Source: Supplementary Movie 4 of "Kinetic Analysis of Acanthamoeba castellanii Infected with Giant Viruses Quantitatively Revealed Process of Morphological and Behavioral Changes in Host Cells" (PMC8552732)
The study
The authors film the free-living amoeba A. castellanii (Douglas) Neff after adding one of four giant viruses isolated in Japan, and measure the shape, movement and number of the cells with their own image analysis program. Healthy amoebae adhere to the bottom of the well and crawl with pseudopodia.

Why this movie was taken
It is the Pandoravirus japonicus set. Unlabelled phase-contrast, ×20 objective, no stain or fluorescent marker. Four wells of one 12-well plate, filmed in parallel, each with one fixed field; the number in each panel is the multiplicity of infection (MOI): 0, uninfected control (top left); 1 (top right); 10 (bottom left); 100 (bottom right). All wells began at the same amoeba concentration (20,000 cells/ml) in PYG medium. The plate stood 2 h under the microscope before filming; images were then taken every 40 s for 32 h. 3 s of movie is 1 h; by the paper's times the movie runs from about 2 to 34 h. No clock or scale bar is printed.

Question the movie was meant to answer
Do the shape, movement and number of the amoebae change over time with this virus, and does this depend on the MOI?

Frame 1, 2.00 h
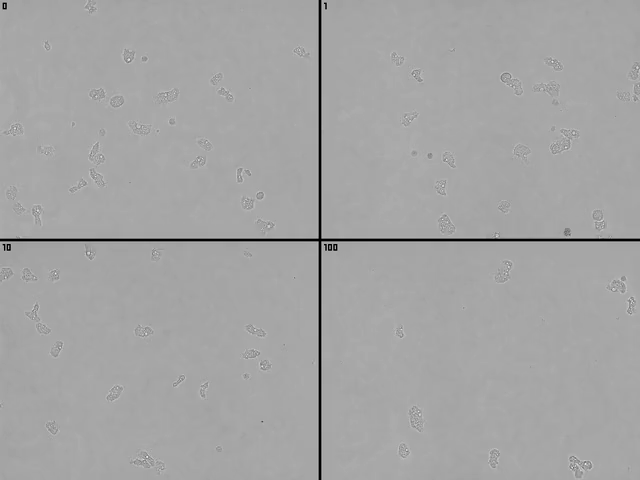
The system is *Acanthamoeba* trophozoites, single cells that grip the well floor and crawl as actin polymerisation pushes out pseudopodia and actomyosin contraction pulls up the rear. In PYG they feed mainly by taking up medium, and they also engulf particles. Pandoravirus exploits that appetite: in other work, its micrometre-sized virions are phagocytosed, open at an apical pore and release their contents into the cytoplasm; the nucleus is then disrupted, and new particles leave by lysis or exocytosis over roughly half a day. The experiment asks whether virus dose changes when amoebae stop spreading, crawling and multiplying.

At 2 h, amoebae at every MOI still look healthy. Most are flattened and irregular or elongated, with ragged, pseudopod-bearing edges and granular cytoplasm holding bright vacuoles, some probably contractile vacuoles expelling water. A few round cells, present in the control too, are probably loosely attached, dividing or dying. Infection may already be under way at the higher doses, but it has not visibly rounded the population. The MOI 100 field holds only about ten amoebae against nearly thirty in the control; with equal seeding, this probably reflects uneven settling, though early detachment cannot be excluded. Each well is therefore best compared with its own start. A still frame cannot show motility.

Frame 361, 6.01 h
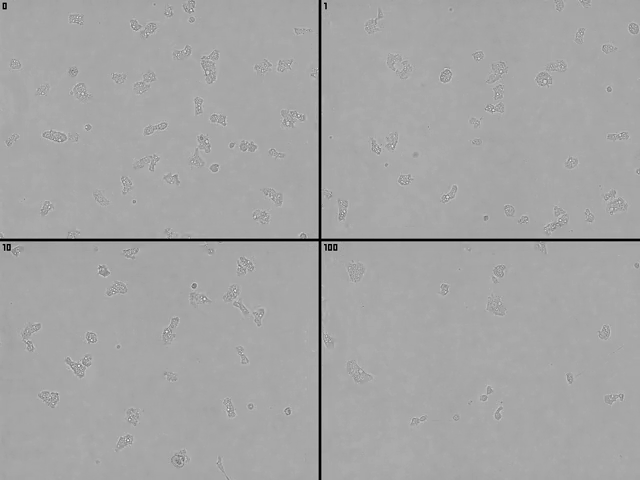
Amoebae at every MOI are still crawling and show no clear collapse by 6 h. Cells have moved so far that few can be matched between moments, and most remain spread, with ragged pseudopods and bright vacuoles, so adhesion and the actomyosin machinery are still working. Attached numbers have risen in the control (roughly thirty to forty) and also at MOI 100 (about ten to the mid-teens), although crawling across the field edges makes these counts noisy. The rise at MOI 100 weakens early detachment as the reason for its sparse start.

Some of the gain is probably division. At MOI 100, a dumbbell-shaped pair joined by a narrow bridge appears at 4 h, and several small, close pairs are present now; *Acanthamoeba* daughters are known to crawl apart. The fine threads trailing from a few MOI 100 cells could be stretched division bridges or poorly released tails. Similar threads at lower MOI argue against a virus-specific sign. Any infection is therefore probably still in a phase that spares shape and motility.

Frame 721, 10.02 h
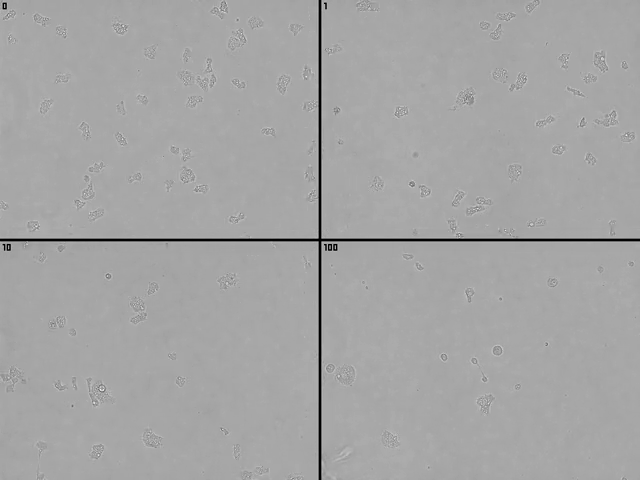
Amoebae at MOI 100 are starting to lose the spread, crawling form, the first change that looks dose-dependent. By 10 h roughly half of the fifteen or so cells there are small, round and smooth-edged, whereas most control and MOI 1 cells remain ragged and spread. The change builds from about 8 h and is incomplete, since a few large granular cells still hold pseudopods. Rounding means that adhesion and actin-driven protrusion are failing, probably because infection is advancing; in other work, pandoravirus-infected Acanthamoeba round up 8 to 10 h after infection (PMC9879987). The small sample and rounding before division still call for caution. MOI 10 shows more small cells but mostly ragged ones. Numbers have not fallen clearly in any well, so there is no sign yet of mass lysis.

A large refractile clump, probably debris, glides through the MOI 100 well from about 8 to 10 h with little change of form while amoebae crawl beside it. The medium there can therefore carry loose objects.

Small size could reflect shrinkage or division without regrowth. Thread-linked pairs of small cells at MOI 100 (6.7 and 10 h) may be unfinished divisions. I was too quick to dismiss threads as virus-unrelated: MOI 10 cells that showed them were also exposed to virus.

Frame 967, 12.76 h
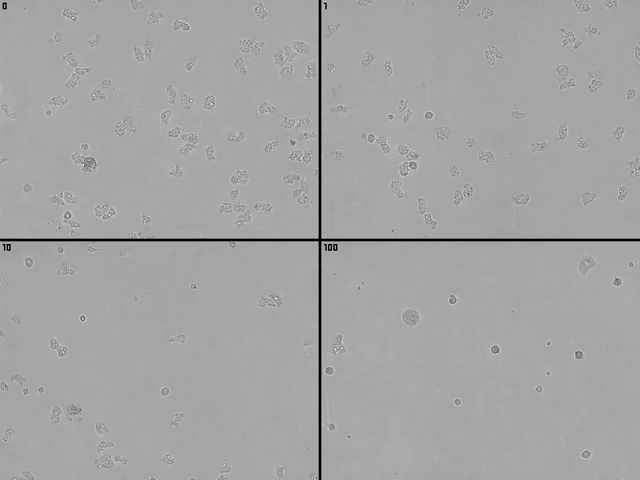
By 12.8 h, amoebae at MOI 100 have largely stopped crawling, while the uninfected population keeps growing. Most of the fifteen or so MOI 100 cells are now round and smooth. Several have stayed within about a cell width for two hours, so this is not brief mitotic rounding. A large rounded cell still creeps, but much more slowly than at 10 h, and only one clearly ragged cell remains. Pseudopod protrusion and traction have probably failed together as infection advances. The round cells keep sharp outlines, so lysis is not yet evident.

Dose separates the wells further. Control cells have increased from about forty-five to sixty, and MOI 1 also seems to be gaining, still mostly spread. MOI 10 is mixed, with more round cells among ragged crawlers and no clear gain.

Rounding alone does not prove infection: in the control, a large dense round cell travels from 10.9 h, often against a spread amoeba that is perhaps carrying it.

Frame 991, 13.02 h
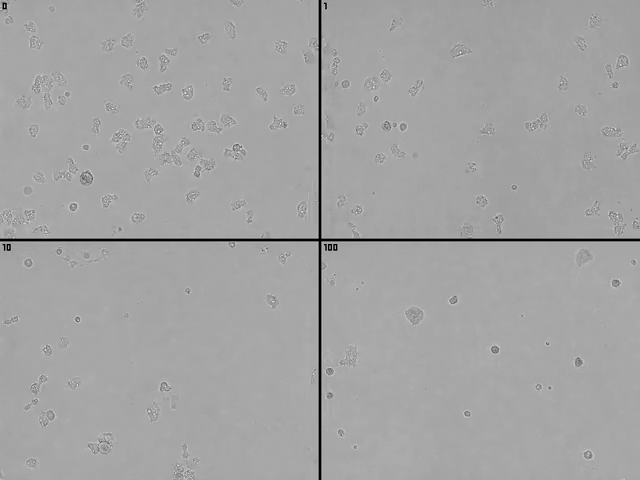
Over these sixteen minutes the amoebae reveal how much motility each dose has left. Control and MOI 1 trophozoites cross several body lengths and reshape continually, meeting and parting in loose clusters, whereas most round MOI 100 cells stay within about one diameter. Their actin machinery is not entirely silent. The ragged cell and the two largest cells still change outline while barely advancing, so I understated the remaining activity by counting only one ragged cell. Protrusion probably now outlasts effective traction. MOI 10 remains mixed, with round cells nearly still beside ragged crawlers.

Displacement is not always crawling: a small, smooth MOI 1 cell glides steadily in a nearly straight line without visible pseudopods, probably drifting while poorly attached. The control's dense round body also keeps moving after one spread neighbour leaves, but a thin crescent, probably another cell, remains at its margin, so it may still be carried. No lysis or clear change in number is visible.

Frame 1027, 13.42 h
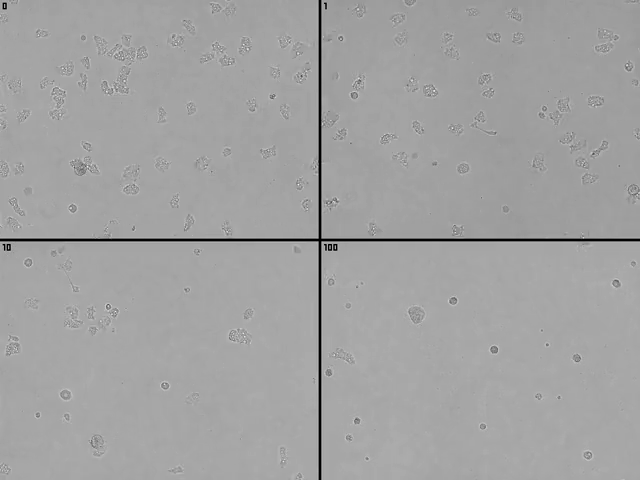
Amoebae at MOI 100 now show two different kinds of movement, only one of them probably self-driven. One of the two largest cells keeps reshaping and has almost left the field, advancing about a body length in 24 minutes, so I was too quick to say it barely advanced: some traction survives. The ragged cell also still remodels, ending as an elongated crescent.

Several small round MOI 100 cells instead slide slowly and steadily along a shared direction, while other round cells nearby stay fixed. That pattern fits loosely attached cells drifting in gentle medium flow better than crawling. At MOI 1, at least two small smooth cells likewise glide along nearly parallel paths, which strengthens the drift interpretation. Rounded amoebae therefore probably differ in how much adhesion they retain.

Control and most MOI 1 cells still crawl and regroup rapidly, and MOI 10 remains mixed. No lysis is visible.

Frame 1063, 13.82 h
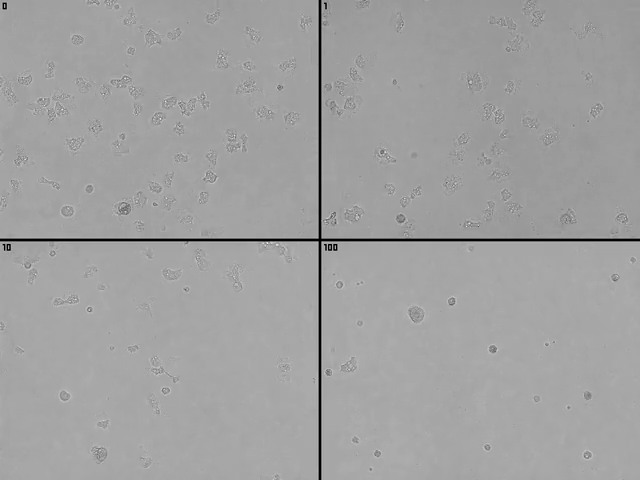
Motility remains arrested at MOI 100, and the round amoebae appear to differ mainly in how well they hold the floor. Several stay put while others drift several diameters along a shared direction. One slides past a neighbour that barely moves, which supports passive transport of weakly adhering cells. The ragged cell contracts from a crescent into a compact, lobed form, and the remaining giant cell subtly reshapes without advancing, so cortical activity persists in a few cells without much travel.

In the control, two larger, smooth round cells now sit among rapidly crawling trophozoites, one appearing beside the dense round cell and staying as that cell moves away. These may be rounding for mitosis, but no cleavage is visible. Rounding is thus occasional without virus but general at MOI 100.

MOI 10 remains mixed: round cells stay near their positions while ragged neighbours exchange places, and a thread still joins one pair. No lysis or clear change in number is visible in any well.

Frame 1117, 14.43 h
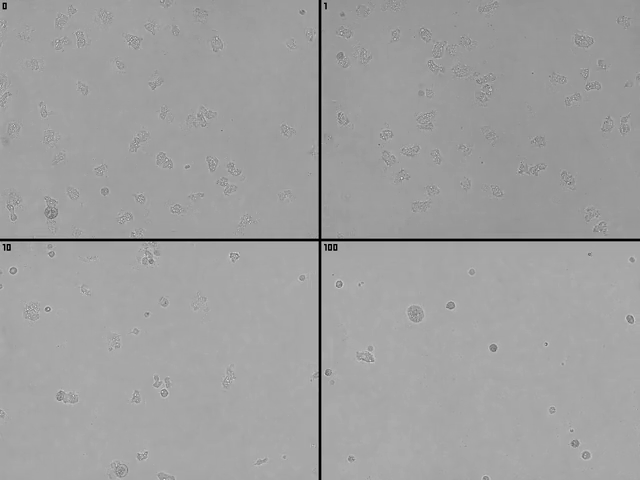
Loss of attachment now shows at MOI 10 too. Two small smooth cells slide several diameters the same way, while another round cell holds its place, so I was wrong to call these round cells simply stationary; the sliders have probably lost most adhesion. Rounding there is not always complete arrest: one notched round cell becomes angular, barely advances and ends against a granular neighbour, so its cortex still contracts. The thread-linked pair separates within minutes and other threads come and go, suggesting transient stretching by crawling cells, though late cytokinesis remains possible.

At MOI 100, the giant cell has become almost circular, whereas the ragged cell stretches, recompacts and creeps about one body length. Loosely held cells keep drifting, and at least one leaves the field, so local losses need not mean lysis; none is visible. Fine specks, however, start to multiply around these cells, to about twice their number at 13 h or more, and in no other well. Virions of pandoraviruses are about a micrometre long (PMC6950457), so released particles are possible, as is fine cell debris.

Neither of the control's two smooth round cells remains recognisably round. That favours temporary rounding, perhaps mitotic, but no cleavage is resolved.

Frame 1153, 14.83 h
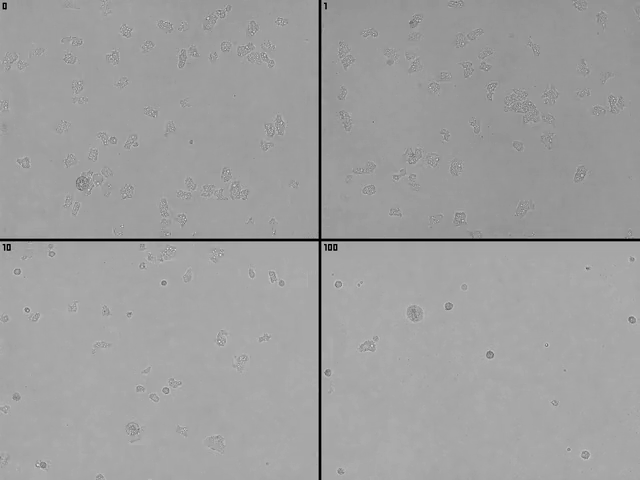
Round amoebae at MOI 10 are losing their grip one by one. The round cell that had come to rest against a granular neighbour parts from it and travels about four diameters without visible pseudopods. Two smaller smooth cells slide the same way while others hold their places, which fits passive drift. A large round body there follows a curved, direction-changing path over several diameters, but the flattened, granular fringe on its margin changes sides as it goes. The fringe looks like a small spread amoeba pressed against it, so the body is probably being carried.

At MOI 100, one of two adjacent round cells drifts out of the field as its partner stays put. This is local loss by weak adhesion; no lysis is visible. The ragged cell repeatedly lobes and compacts but gains barely a body length; the giant cell holds its place.

Sliding is not virus-specific: a small smooth control cell also glides several diameters. The control's dense round body travels about three diameters with other cells or a fringe at its edge for much of the way, so it too may be carried. Control and most MOI 1 cells still crawl vigorously.

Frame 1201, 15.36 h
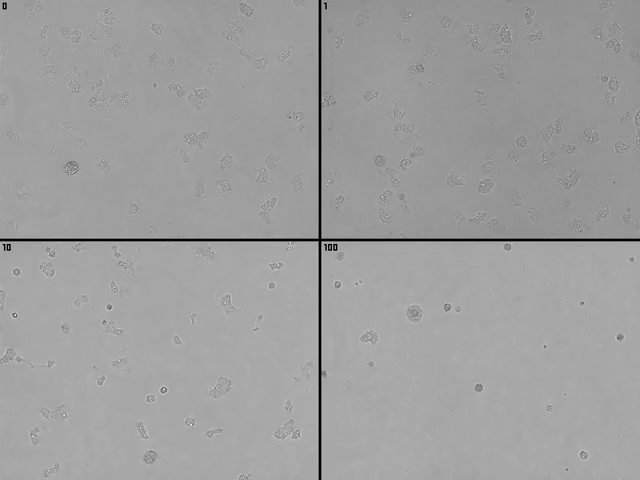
At MOI 100, weakly held amoebae are letting go of the floor rather than regaining motility. One dense round cell keeps its place until about 15.0 h, then slides roughly four diameters; other small round cells drift the same general way, one coming alongside a neighbour that stays fixed. This suggests residual attachment gives way gradually, and gentle flow then carries the cell. The giant cell stays anchored while its outline ripples, and the ragged cell recompacts without net travel. Fine specks there reach about four times their number at 13 h, although no lysis is visible.

At MOI 10, a long thread near the field edge persists for at least ten minutes and ends by joining two separated cells. Transient stretching is therefore too simple for every thread; it may be a cytokinesis bridge or a stuck tail. The large round body again reverses course with a crescent-shaped cell against its margin, which fits carriage by that cell.

The control's dense round body turns back and ends clear of large neighbours, with a small fringe at its edge. The fringe could be its own pseudopods or a thin carrier cell. A large round MOI 1 cell also travels several diameters. Roundness alone therefore does not mean arrest.

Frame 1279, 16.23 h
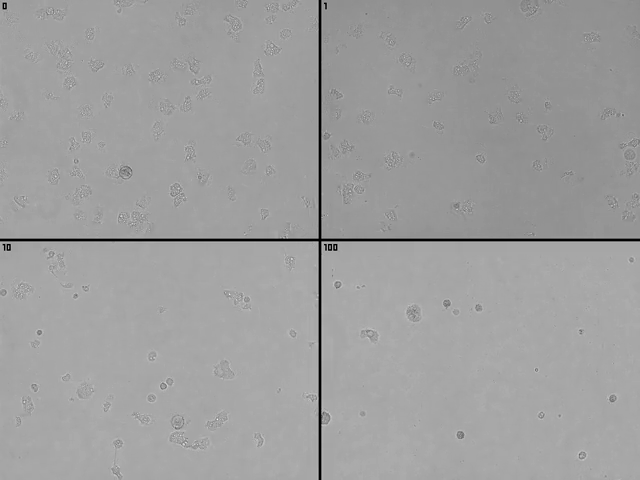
Drift now dominates movement at MOI 100. One cell slides in steadily from the field edge, and five or so other rounded amoebae move the same way, some over several diameters, while two hold their places and others barely shift. A shared direction with unequal distances fits gentle flow acting on cells with different residual adhesion. The giant cell stays anchored as its outline becomes oval and lobed, and the ragged cell rounds, then notches again: the cortex still contracts without useful traction. No lysis is visible.

At MOI 10, the thread-linked pair stays joined for at least 26 minutes, lengthening as its cells separate. Another thread joins a pair at the end, so a slow-to-break cytokinesis bridge remains plausible beside a stuck tail. The large round body still wanders while a fringe-like cell keeps to its margin. Elsewhere a spread granular amoeba covers a small round cell at 15.8 h and parts from it minutes later a few diameters away, so crawling cells can displace arrested ones.

MOI 1 falls from about sixty amoebae to forty-five, but most remain spread and mobile, so crawling out of the field could explain this. The control stays crowded; its dense round body crosses several diameters, latterly against a spread amoeba, so carrying or pushing may contribute.

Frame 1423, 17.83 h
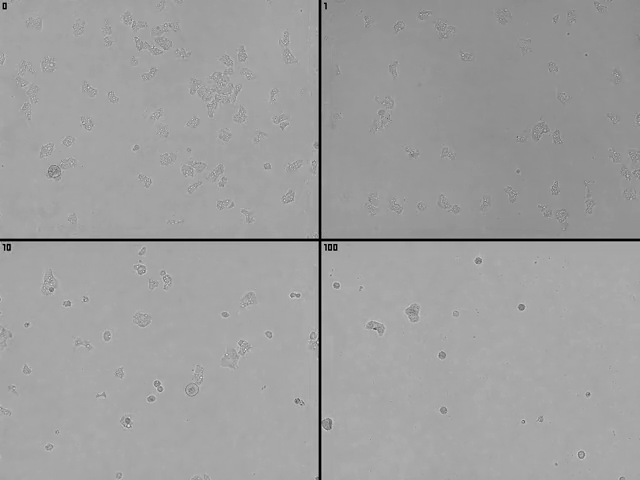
Crawling amoebae at MOI 10 now visibly carry the large round body. A granular spread cell meets it by about 16.3 h, and the two travel together for some five of its diameters until about 16.8 h, when the carrier leaves. Left alone, smooth and ring-like, the body moves only about three diameters per hour, steadily and without reversals, roughly a quarter of its speed with a companion. Its earlier wandering was therefore probably carriage, and its present movement is probably drift. A trio of round cells holds its place nearby among changing ragged cells.

Amoebae at MOI 100 are losing effective attachment faster than they lose the ability to contract. At least two rounded cells slide out of the field while two others slide in from the opposite edge, and two dense cells that lay close to the giant cell travel several diameters the same way. Three or so small cells stay fixed. The steady count of about thirteen therefore hides turnover of individuals, and cannot by itself measure survival. The giant cell becomes waisted and lobed in place, while the ragged cell compacts and then re-extends into a crescent, so some cortical actomyosin still works. No lysis is resolved.

Control and MOI 1 populations remain mostly spread, mobile and without clear change in number. The control's dense round body moves fast both beside neighbours and at moments when only small fringes touch it, so its own motility cannot be separated from carrying.

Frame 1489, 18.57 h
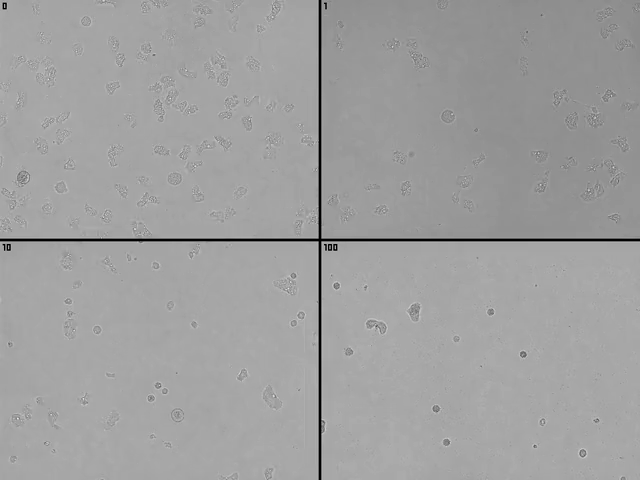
Amoebae in the control and at MOI 1 can still withdraw temporarily from crawling, whereas at MOI 100 the loss of movement looks lasting. In the control, a few large cells end rounded among vigorous crawlers. At MOI 1, one large cell becomes smoothly circular by 18.3 h and holds its place for at least fifteen minutes. Mitotic rounding would fit, but no cleavage is resolved and infection could explain the MOI 1 cell. The control's dense round cell lingers near neighbours, then travels about three diameters within minutes.

At MOI 100, several round cells again slide a shared way while at least two stay fixed. A small angular cell rounds in place; the ragged cell folds into a tighter bend, and the giant cell tapers without advancing. Cortical contraction thus persists without useful traction. No lysis is resolved.

At MOI 10, the trio holds on beside ragged cells. The large circular body, with no cell riding alongside, moves slowly and steadily without reversing, which fits drift.

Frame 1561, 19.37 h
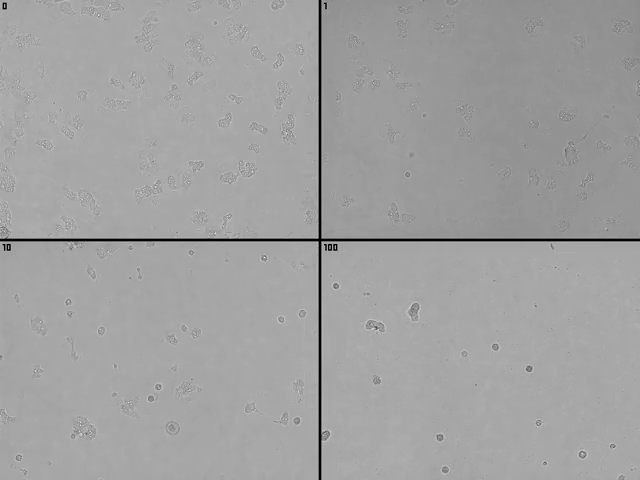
MOI 100 amoebae are still losing their grip without regaining motility. Most of the round cells slide the same way, some by about four diameters, while at least two hold fast; this again fits gentle flow acting on unequal adhesion. The ragged cell draws into two rounded lobes and the giant cell narrows in place, so the cortex still contracts without traction. Fine specks now number several times those at 13 h, with no such rise in the other wells. Release of particles or fragments is therefore probably under way, although no lysis is resolved.

At MOI 1, by contrast, the smooth circular cell loses its shape after 18.7 h, leaving only irregular cells nearby. Its rounding was therefore probably temporary, whether by division or simple re-spreading. The control's large pale round cell also soon disappears among vigorous crawlers.

At MOI 10, one of the trio leaves its partners by about 19.2 h, while the large circular cell shifts only about a diameter. A clump of granular cells still advances several diameters, so traction survives in some. A small dumbbell pair stays joined for at least sixteen minutes, perhaps slow cytokinesis.

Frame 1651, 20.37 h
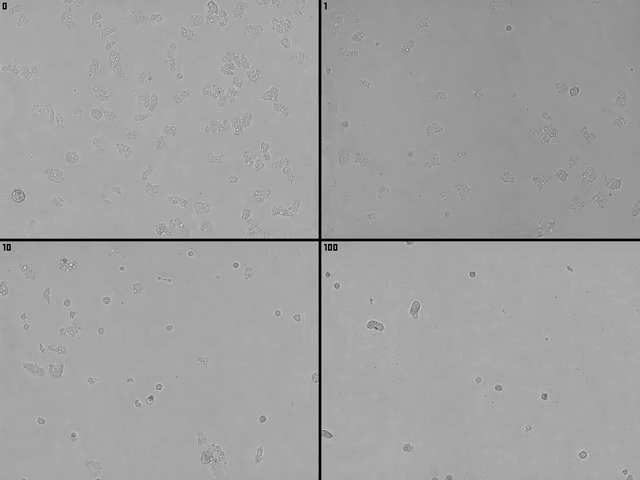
Amoebae at MOI 10 again show how crawling cells can move arrested ones. The granular clump advances until, by about 19.8 h, it meets the large circular body that had been drifting alone, and the body then travels on with it for several diameters. Contact with motile neighbours thus moves rounded cells as well as drift does; adhesion or partial engulfment could explain it. The remaining two of the trio hold their places. A compact dumbbell lengthens over about twenty minutes into two small bodies joined by a thread, which fits slow cytokinesis, though a stretched tail is possible.

At MOI 100, several cells slide steadily the same way, one by about eight diameters, while at least two stay fixed and others enter and leave the field. The ragged cell reshapes into a compact bend without travelling. No lysis is resolved.

The control stays crowded and mobile. Its dense round body seems to leave the field and return, ending clear of neighbours. MOI 1 remains mostly spread.

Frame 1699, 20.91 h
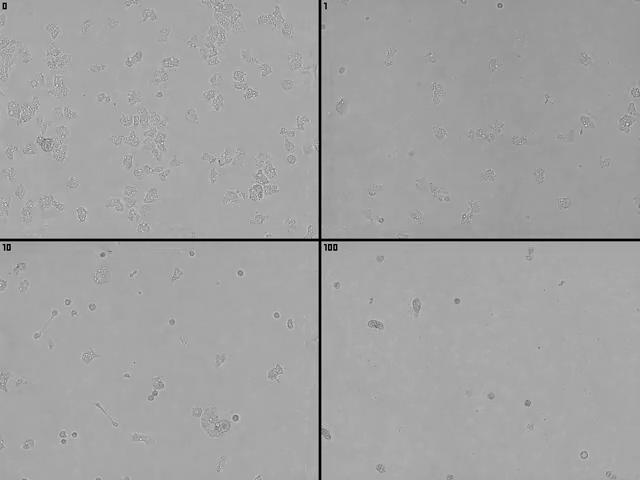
Amoebae at MOI 10 are now aggregating around arrested neighbours. The granular clump has become one very broad, flat body, either a single spread cell or several closely pressed together. A round cell lies within its outline, so engulfment is plausible, though overlap would look the same. A second round cell, nearly fixed until a ragged cell reaches it, then travels several diameters to the body's edge, which strengthens contact transport. Two long threads are visible.

At MOI 1 a slender cell crawls up to a granular one before a thread links them; the thread then shortens within minutes. Some threads therefore probably form by stretching after contact, not by cytokinesis. A smooth round MOI 1 cell becomes oval as it travels to the field edge.

At MOI 100 most round cells drift the same way while two stay fixed, and the ragged cell pinches into two lobes without travelling. One small cell fades, by lysis or lifting out of focus. The control is more crowded and clustered; its dense round cell joins a group.

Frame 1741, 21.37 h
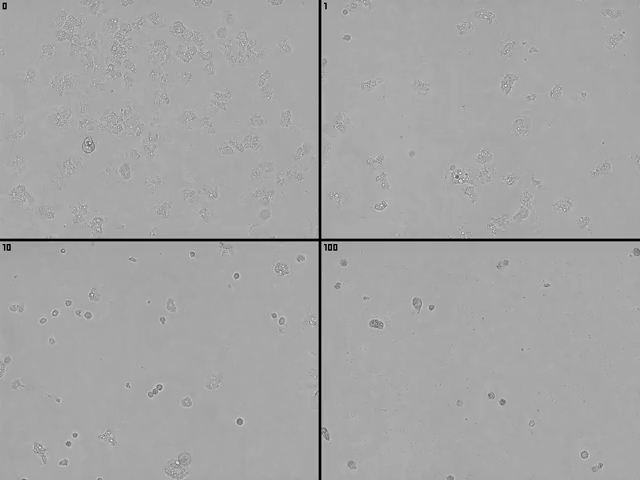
Amoebae at MOI 10 show that contact transport is selective. The broad body crawls a few cell diameters away and its associated round cell goes with it, ending overlapping the body's margin rather than clearly enclosed. That suits surface adhesion or partial engulfment better than complete uptake. The round cell it had reached earlier is left almost in place, so contact alone does not ensure carriage. One threaded pair ends as two separate round bodies with no visible link.

At MOI 1 a large cell crawls in from the field edge by 21.1 h and advances about two body lengths, carrying dark bodies and bright vacuoles. It has probably engulfed cells or debris, though this is not resolved.

At MOI 100 several cells drift the same way, one halting beside a neighbour that stays fixed. The ragged cell recompacts and the giant cell becomes teardrop-shaped, both without travelling. A pale cell persists, so the fading I noted need not have been lysis.

The control remains crowded; its dense round cell lingers, then moves two to three diameters and ends alone.

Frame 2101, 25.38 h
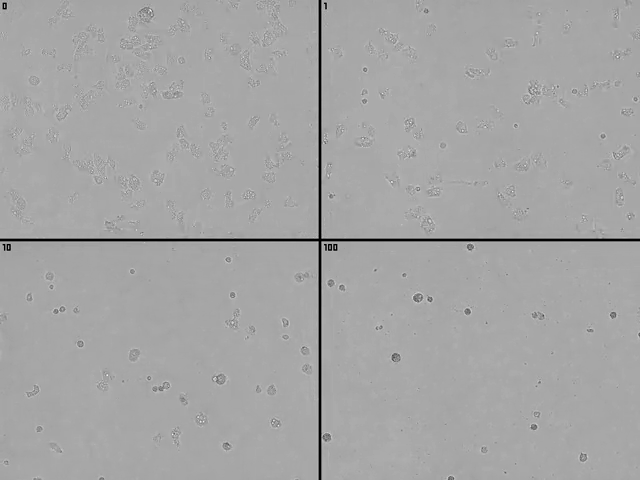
By 25.4 h the two largest MOI 100 amoebae have lost most of their remaining shape changes, so even the cortical contraction that outlasted traction is fading. The ragged cell is oval by 22.0 h and smoothly circular by 23.4 h. It keeps nearly its place until about 24.7 h, then moves two to three diameters without pseudopods, probably as its last grip fails. The giant cell turns from teardrop to nearly circular without travelling. Smaller cells drift or stay fixed, and the number remains near eighteen. Fine specks peak there at about ten times their number at 13 h, around 22 to 24 h. Continuing release of virions or fine debris would fit, but no cell is seen to burst.

At MOI 10 rounding is spreading: the broad body is no longer recognisable by 25.4 h, and compact round cells outnumber the few ragged ones. Few specks have appeared there. Infection probably progresses more slowly or less synchronously than at MOI 100.

At MOI 1 the field thins to about half by 22.7 h, then refills within two hours, faster than division would allow, so crawling across the edges drives these counts. More small round cells now appear among the spread ones, a possible first sign of infection at low dose. Control cells remain spread, crowded and mobile.

